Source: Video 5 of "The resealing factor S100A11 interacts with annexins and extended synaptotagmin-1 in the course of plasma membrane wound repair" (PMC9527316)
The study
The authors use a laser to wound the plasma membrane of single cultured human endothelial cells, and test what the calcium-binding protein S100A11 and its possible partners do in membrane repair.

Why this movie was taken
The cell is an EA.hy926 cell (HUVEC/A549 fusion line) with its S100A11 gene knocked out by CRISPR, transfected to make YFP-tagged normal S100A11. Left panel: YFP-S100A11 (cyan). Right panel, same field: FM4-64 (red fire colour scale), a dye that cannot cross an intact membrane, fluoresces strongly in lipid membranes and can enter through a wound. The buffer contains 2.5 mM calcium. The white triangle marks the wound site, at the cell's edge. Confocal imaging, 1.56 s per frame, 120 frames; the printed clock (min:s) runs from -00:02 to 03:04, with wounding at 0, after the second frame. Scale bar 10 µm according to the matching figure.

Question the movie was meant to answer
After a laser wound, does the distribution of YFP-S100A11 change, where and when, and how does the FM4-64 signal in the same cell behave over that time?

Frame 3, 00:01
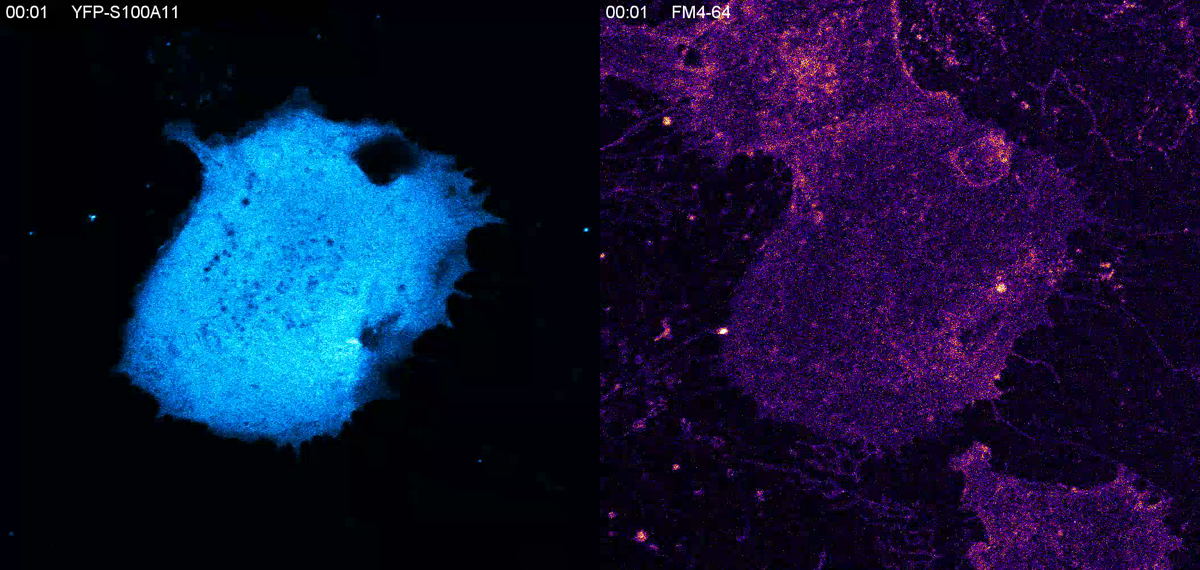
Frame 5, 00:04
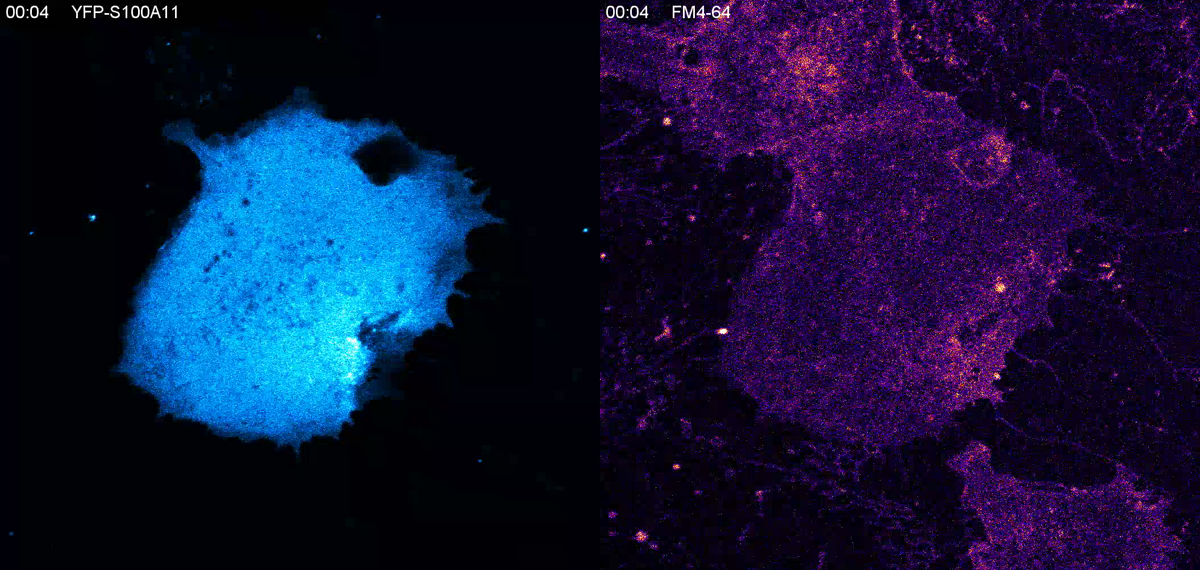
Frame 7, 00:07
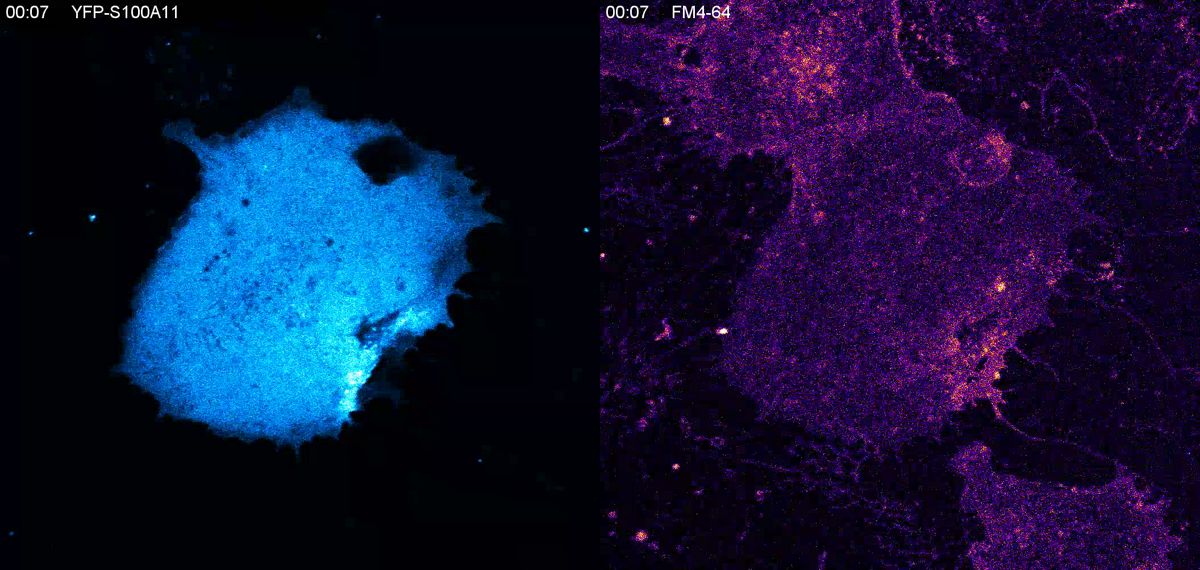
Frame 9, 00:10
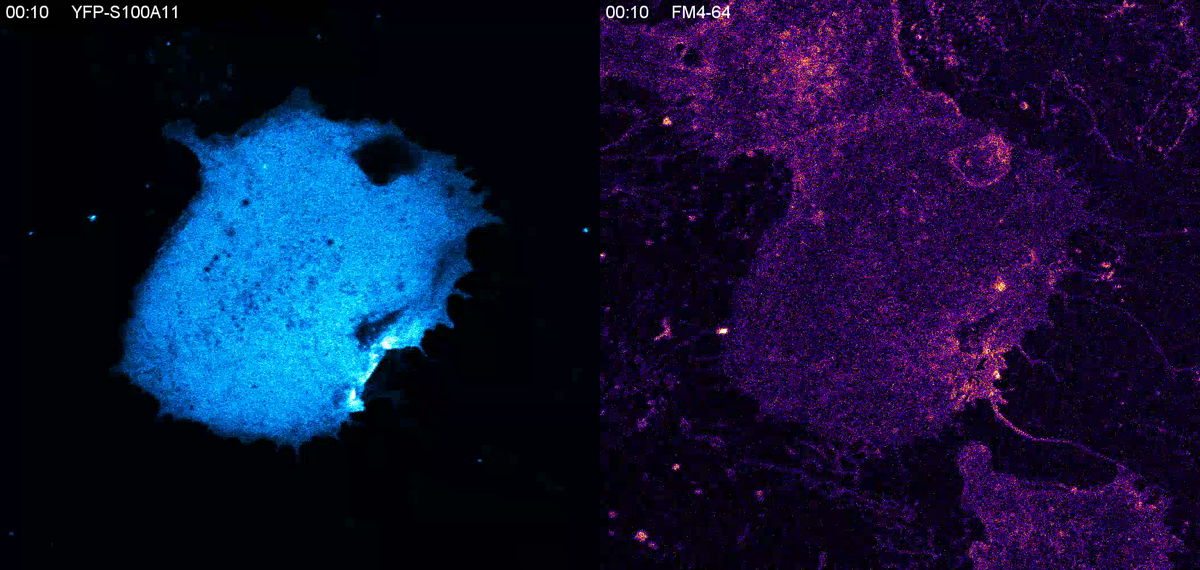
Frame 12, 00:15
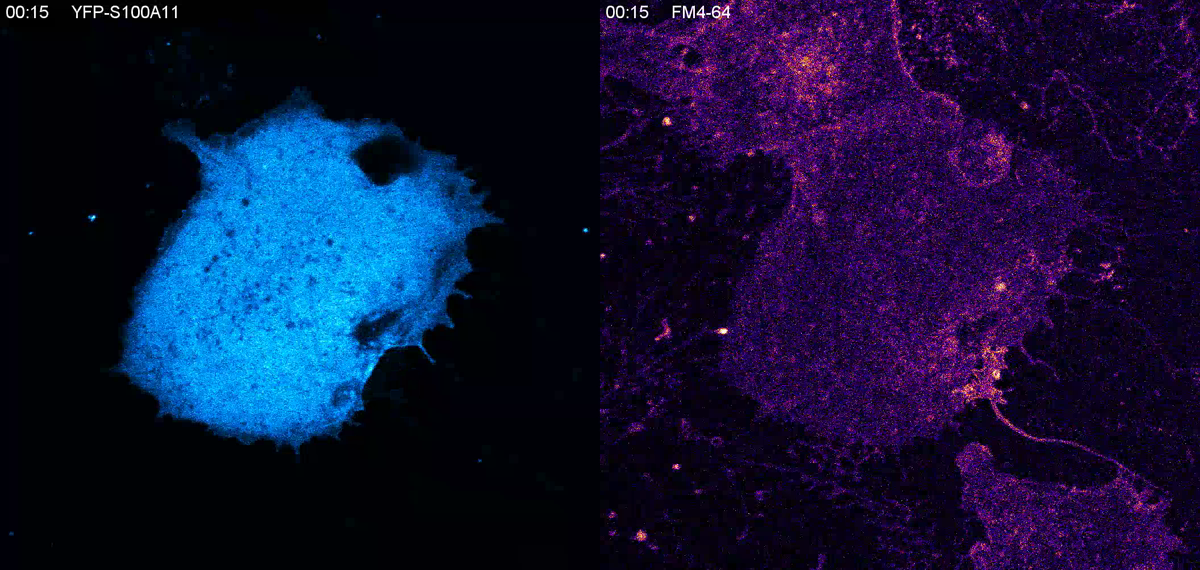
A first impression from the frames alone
Cell appears to wall off and abandon the wounded margin behind an S100A11 belt. Seen: YFP-S100A11 piles up behind the margin, becomes a sharp straight belt by about 00:10, and that line becomes the lasting cell edge. Beyond it, FM4-64-stained membrane persists without YFP and is later separated by a dark gap. Inference: the damaged piece is isolated or excised, not patched. Other work links S100A11, annexin A2 and F-actin to excision repair. Full membrane scission is not shown.

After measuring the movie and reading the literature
Wounded cell edge emptied and left behind
In this cell, a laser wound at the rim empties a piece of the margin, and within about 10 seconds the cell has a new edge inside it and leaves the dye-filled piece outside; whether the bright S100A11 belt on that edge helps cut the piece off is untested.

What cannot be settled comes first. Whether the remnant is fully cut off, and what cuts it, is untested: there is no z-stack, bleach, inert cytosolic marker or actin label, and the remnant still touches the cell at its upper corner at the end.

The observation itself holds. After the laser hits the thin margin, YFP-S100A11 leaves a patch of about 41 µm2: its signal halves in the first frame after wounding, falls close to background by about 45 s, and never returns. Meanwhile a YFP front moves outward from the body, stops at one line and condenses into a belt that peaks at about 10 s, at 2.4 times the pre-wound rim. The belt fades by about 30 s, but the edge stays, slipping inward some 1.5 µm. Outside it the FM4-64-bright membrane persists for three minutes.

The dye tells the compartments apart. The patch more than doubles, the strip inside the belt rises briefly and returns to baseline, and the deeper cell hardly changes. A faint fibre on the patch brightens progressively outward over some 15 µm. A fibre on the cell's side does not in its outer two thirds, though its base does. The gap is not purely late: holes appear along the future boundary at frames 5-7, before the belt is complete.

A dye-bright, marker-empty patch is present in 4 of 5 cells with a marker: here and in Videos 6, 8 and 12. It is absent in Video 9, where repair fails and dye fills the cell. Video 6 is weak: 10 µm2, with 42% of the hot area outside the edge. A strong S100A11 belt appears in only 1 of 4 S100A11 movies, and Video 6 is a knockout cell without S100A11. These single cells differ in construct and type, so they only suggest that the belt is not what makes the remnant.

I read this cell as abandoning a leaky lamella, with a new edge at its base that S100A11 coats, about 80% likely. Passive tearing of a stuck lamella may make the gap; active excision is possible.

Fig. 2A prints this cell and the remnant is plain, yet the text read speaks of recruitment and restricted dye, and its circular and whole-cell measurements merge remnant with cell. Excision by S100A11-ANXA2 is an established model, and a ruptured, permeabilised protrusion resealing at its base has been filmed. So this is a new case of a known kind.

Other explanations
1. Active S100A11/ANXA2/F-actin excision. For: belt position and time, published model. Against: weak belts with equal patches; complete scission not shown. No actin or annexin label in this movie, so untested. 25% as a contributor.
2. Passive tearing: the adherent, damaged lamella stays stuck while the cell edge retracts under tension. For: holes at frames 5-7, a straight then concave edge, edge slipping inward later, remnant static and tethered. It does not itself explain resealing, but is compatible with the best explanation. 45% as the mechanical cause of the gap; untested.
3. Photobleaching of YFP by the ablation pulse. For: halving at frame 3. Against: loss goes on over 20 s without refill from a bright body, and the patch border becomes the lasting edge. May add to frame 3; as the whole account 3%.
4. Focus change or display clipping. Against: background steady, drift 0.6 px or less, neighbour falls only from 130 to about 114. Compression can hide very weak YFP in the patch. 2%.
5. A thin intact lamella bridging the gap, too thin for YFP. FM minimum 95-98 against background 45 could be blur from both sides or thin membrane. Not excluded, 15%.

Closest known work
Nearest opened: PMC3931818 (passages read): annexin A1-YFP in streptolysin-treated HEK 293/SH-SY5Y cells; a perforated protrusion contracts, is wrenched apart, its distal part stays attached, and the plasmalemma reforms at its base, with clear demarcation of permeabilised and intact compartments. Same: damaged periphery left behind, new edge sealed. Left as new here: laser wound of an endothelial lamella, seconds timescale, S100A11 on the new edge, and dye running out along the remnant's fibre.
PMC6802926 (passages read): review; ANXA2-S100A11 promotes cortical F-actin that excises damaged membrane, placed after resealing. Same protein and outcome; here separation begins within seconds.
PMC11387490 (passages read): S100A11/ANXA2/actomyosin/septin repair domains in toxin-treated cells, cites excision; no abandoned margin in the passages read.
PMC4026250 (Jaiswal 2014): tried, not readable; known only through; the original excision model, and may show similar images.
PMC7733495 (search abstract only): membrane fragments pulled out behind migrating cancer cells, then repaired; cause differs.
PMC9527316 (source, opened): see above.

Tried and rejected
Fixed-threshold connectivity as proof of scission: rejected; the answer depends on the threshold and the remnant touches the cell at its upper corner. Belt heights compared between movies as proof that the belt is dispensable: only suggestive, as constructs, expression and cell types differ, endogenous S100A11 in HUVEC is unlabelled, and Video 12's rim is dim and compressed. The second fibre as a clean negative control: withdrawn in part, since its proximal third brightens too. Lost area in Video 9 at frames 26-40 (23 µm2) is not counted as an abandoned patch: marker dims over the whole cell and similar loss (20 µm2) occurs elsewhere. Searches for a laser-severed lamella gave nothing closer.

